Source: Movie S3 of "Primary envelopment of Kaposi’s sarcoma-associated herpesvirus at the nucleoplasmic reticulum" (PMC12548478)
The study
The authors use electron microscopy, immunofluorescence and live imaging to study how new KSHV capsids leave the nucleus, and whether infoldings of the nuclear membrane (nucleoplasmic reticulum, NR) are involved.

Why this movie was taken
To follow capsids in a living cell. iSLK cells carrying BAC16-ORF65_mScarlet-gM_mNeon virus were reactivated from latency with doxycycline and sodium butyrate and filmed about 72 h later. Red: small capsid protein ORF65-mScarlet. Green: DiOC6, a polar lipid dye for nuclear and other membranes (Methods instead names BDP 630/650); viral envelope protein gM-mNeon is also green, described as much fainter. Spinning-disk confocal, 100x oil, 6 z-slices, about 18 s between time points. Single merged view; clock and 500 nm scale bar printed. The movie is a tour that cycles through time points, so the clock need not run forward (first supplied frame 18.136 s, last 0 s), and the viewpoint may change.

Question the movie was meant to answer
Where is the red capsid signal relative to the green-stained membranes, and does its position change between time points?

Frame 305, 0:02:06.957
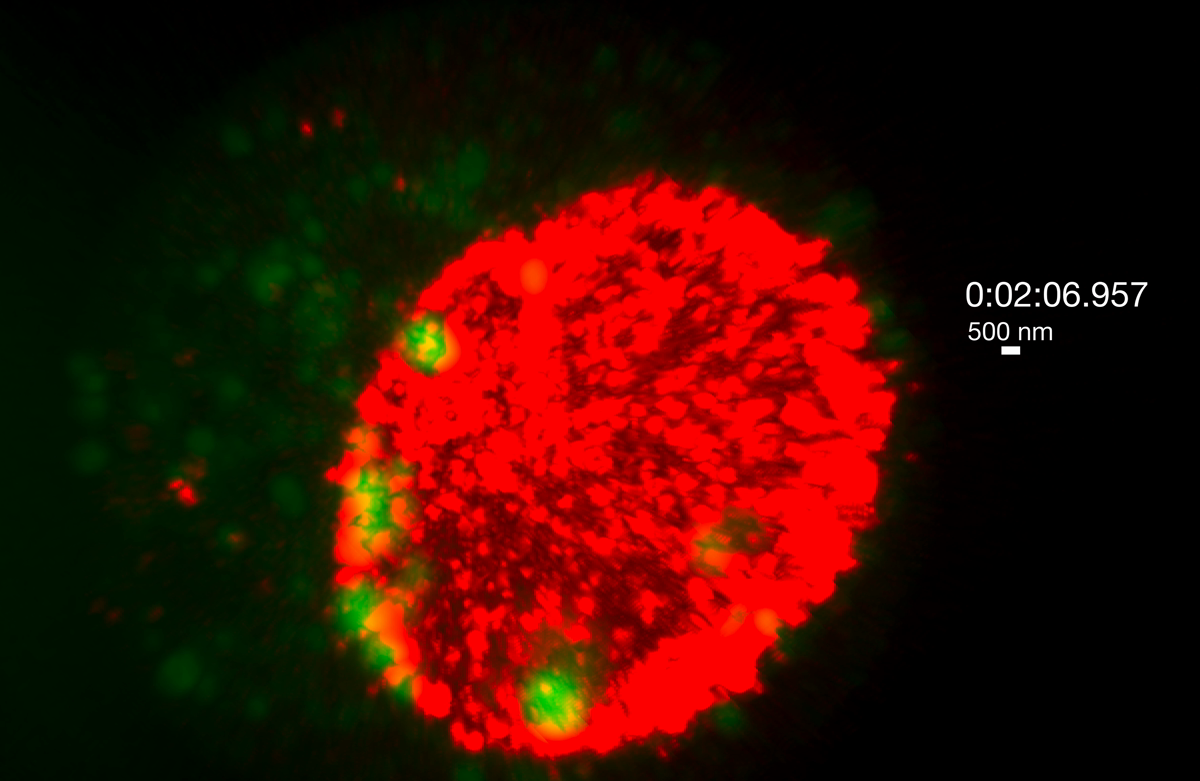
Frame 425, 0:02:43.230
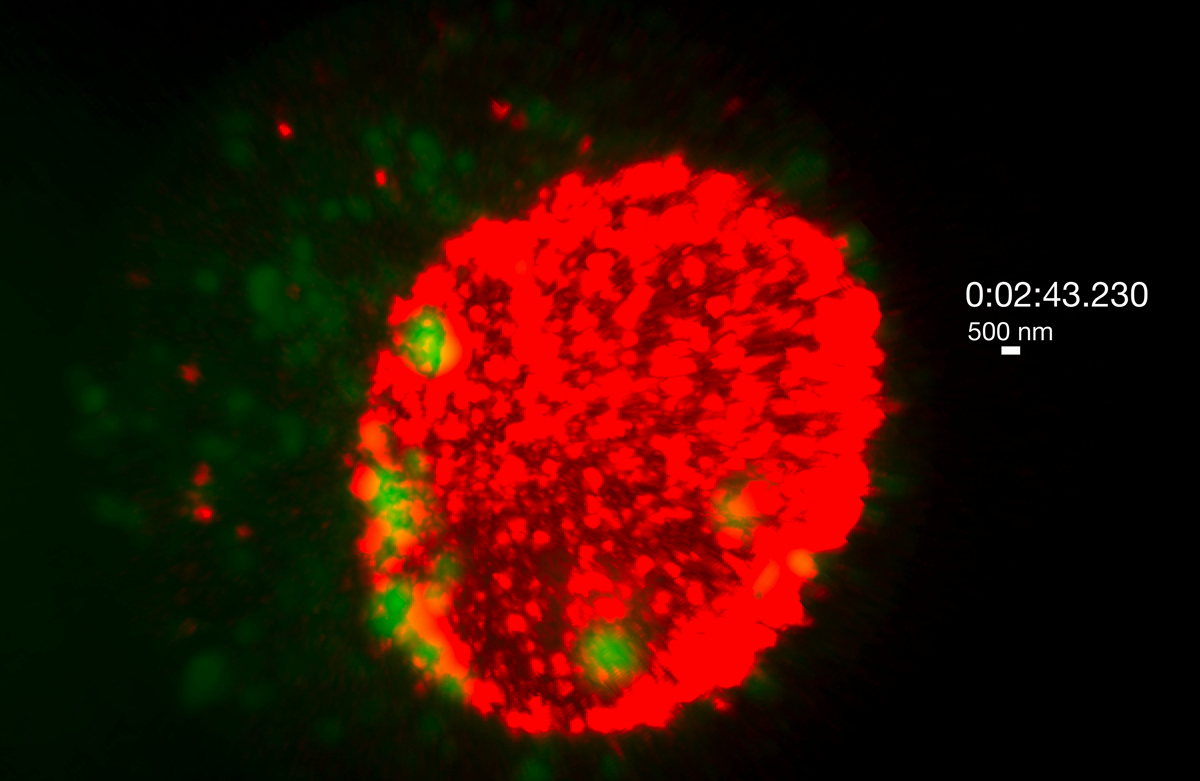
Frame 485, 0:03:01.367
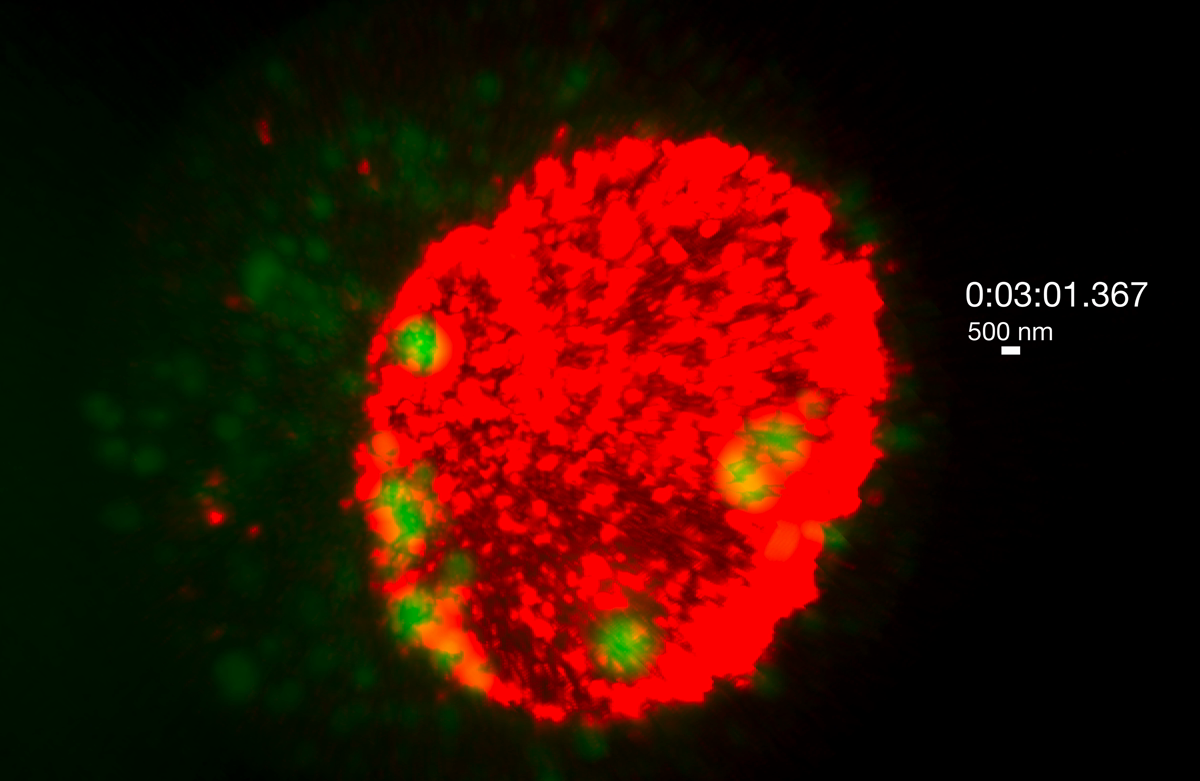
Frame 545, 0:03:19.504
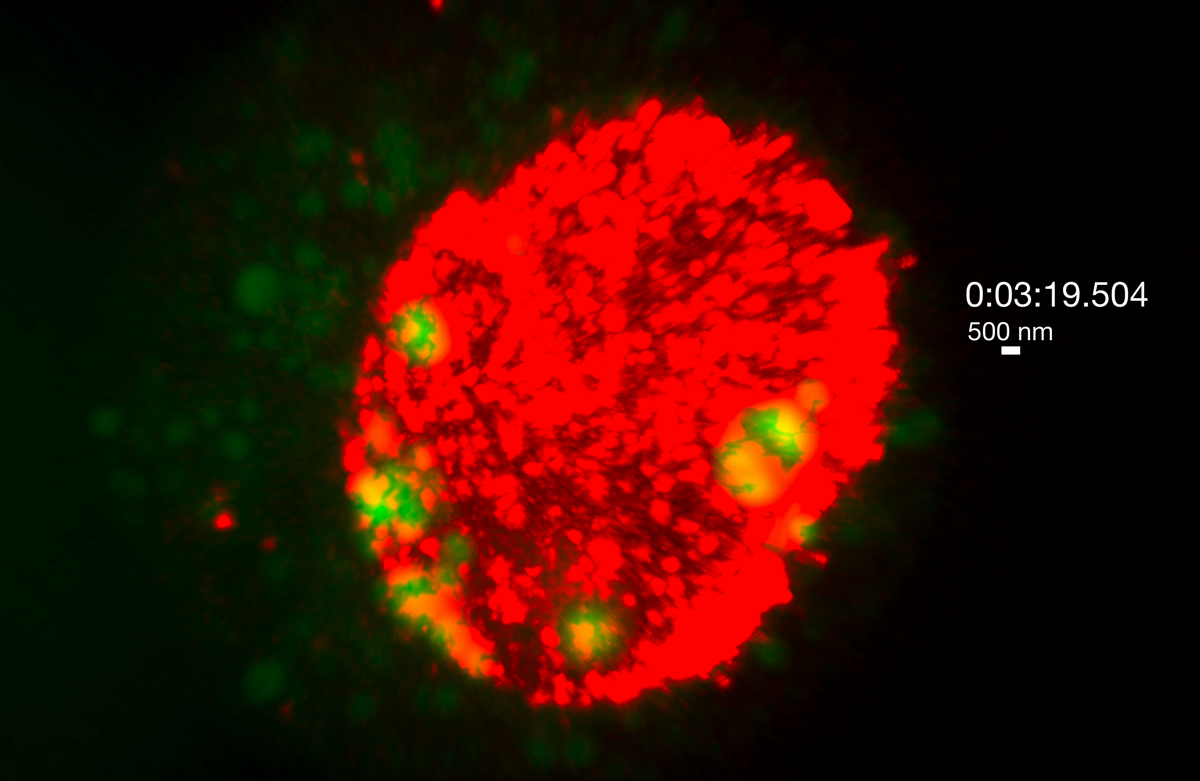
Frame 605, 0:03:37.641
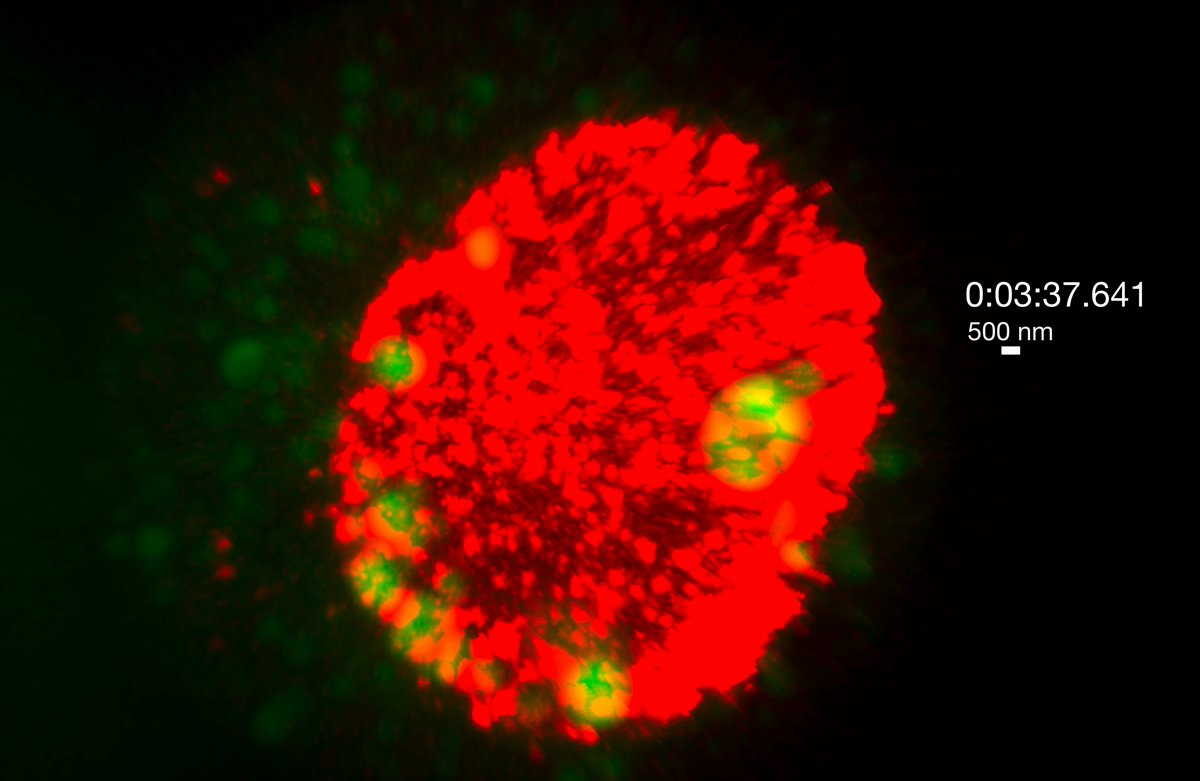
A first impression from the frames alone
A faint pocket becomes a large, capsid-associated membrane body in about 90 s, then almost vanishes in one step. Seen: at 2:06–2:43 the site is a dim dye area with little or patchy ORF65. It is two-lobed at 3:01, one oval about 3 µm across at 3:37–3:55, and faint streaks at 4:13. While the clock is held (2:06, 3:01, 3:19, 3:37) the picture pans but the site keeps its form, so the changes belong to new time points. Inference: an infolding or intranuclear membrane body may inflate, fill with capsids and empty or rupture. A body drifting through the six slices is at least as likely, because interior ORF65 also drops at 4:13. It is the largest capsid–membrane change in the movie and is unexplained by the background.

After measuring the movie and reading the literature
Nuclear membrane blob likely moves through focus
In one infected nucleus a membrane blob seems to swell and then vanish, but a faint patch was there from the start and two other blobs vanish in the same step, so movement in and out of the imaged depth is more likely than inflation and bursting, although the raw slices needed to prove it are not available.

First the limits. This is one event in one nucleus over 15 time points, and the test that would settle its cause, dye measured through the raw slices, cannot be run on rendered frames.

What is seen: in a nucleus full of capsid protein (red), a lipid-dye body (green) on the right brightens from a peak of 103 at 2:43 to 238 at 3:55, reaches about 4 by 2.5 micrometres, and falls to 63 at 4:13. It is two-lobed on the way. The file's second pass repeats the first and adds no replicate.

Three details change the story. The body does not start at 2:06: a dim patch sits at the matching place from 0:00, and the authors' green-only panels, where red cannot hide it, show a soft spot there. The loss is not private: in the last step, 3 of 4 bodies compared vanish or nearly vanish and the bottom one brightens; two leave faint ghosts. That rules against bleaching and fits a nucleus shifting through the imaged depth, or a last stack with slices missing. And red in the body matches other patches of the nucleus in 4 of 4 bright time points, so filling with capsids is not shown, although saturation makes this test weak. Saturated red also hides part of a weak green object, which overstates the brightening.

The nucleus, or the view, was already turning in plane: 3 of 3 bodies move 11 to 18 degrees the same way by 2:43.

Several measurements do not help or point the other way. The bottom body stays flat while this one grows fourfold from 2:43 to 3:19. The nuclear outline does not shrink during growth. Red texture changes no more in the last step than in others. Cytoplasmic vesicles hardly change. Edge sharpness was uninformative. Out-of-plane motion is therefore inferred. I put depth movement or a missing part of a stack at about 70%, and real swelling with collapse at about 15%; the full novel case gets 10%.

The paper's one figure of this cell, Fig. 10, ends at 1:30 and does not mark the spot; the passages read do not discuss it. Large compound infoldings are shown statically in the paper and in cytomegalovirus. The nearest live result is the disintegration of reticulum membrane around a lipid droplet in uninfected cells. The growth or rupture of such a compartment during infection would be new, but this movie does not establish it.

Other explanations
Probabilities are judgements; the first one is the rival, the rest are variants.
1. Real inflation or fusion, then collapse or rupture: about 15%. For: two lobes become one oval; growth is not synchronous with the bottom body. Against: patch present from 0:00, 2 other bodies lost in the same step, red not enriched. Release of contents not tested.
2. Body above or below the nucleus, or in a surface indentation: about 12%. No lamina marker, no turned view in sampled frames. Not testable; compatible with depth motion.
3. Bleaching or exposure: about 3%. The bottom body brightens as the others vanish.
Variant inside the 70%: incomplete last stack (4:13 is the last clock value). For: selective loss, core fraction with red below 150 rises 0.17 to 0.35. Against: vesicles mostly remain. Cannot explain the growth.
Identity (infolding, whorl or lipid droplet) is open: the dye is not specific.

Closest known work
PMC6349838 (opened in passages), nearest: live imaging of an LBR ring around a droplet in type I NR disintegrating and releasing the droplet. Same: an NR compartment lost on film. Differs: uninfected, hepatocyte-type cells, INM marker. PMC12548478 (source; opened in passages): same cell, static compound infoldings by EM; no account of this body found. PMC4664973 (opened in passages): HCMV infoldings in fixed cells, 1st-3rd order, spherical parts up to 1 um; no dynamics. What would be new is growth and loss of such a compartment in a herpesvirus-infected nucleus within minutes, and that is the part not established here. Other hits were seen as abstracts only.

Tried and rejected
Edge steepness as a focus measure: dim patches are cut by red and look artificially steep, so it neither supports nor excludes defocus. Red texture correlation for a depth jump: ordinary steps already fall to 0.31-0.47, and the last is 0.33. Cytoplasmic red puncta: contaminated by nuclear fragments at several time points (red pixels up to 15k), not used. Total green in the nuclear mask: mask clips edge bodies at 4:13, not used. Rotated view late in the file: none in sampled frames. Raw-slice depth profile, lamina marker, full-depth stacks: not available.

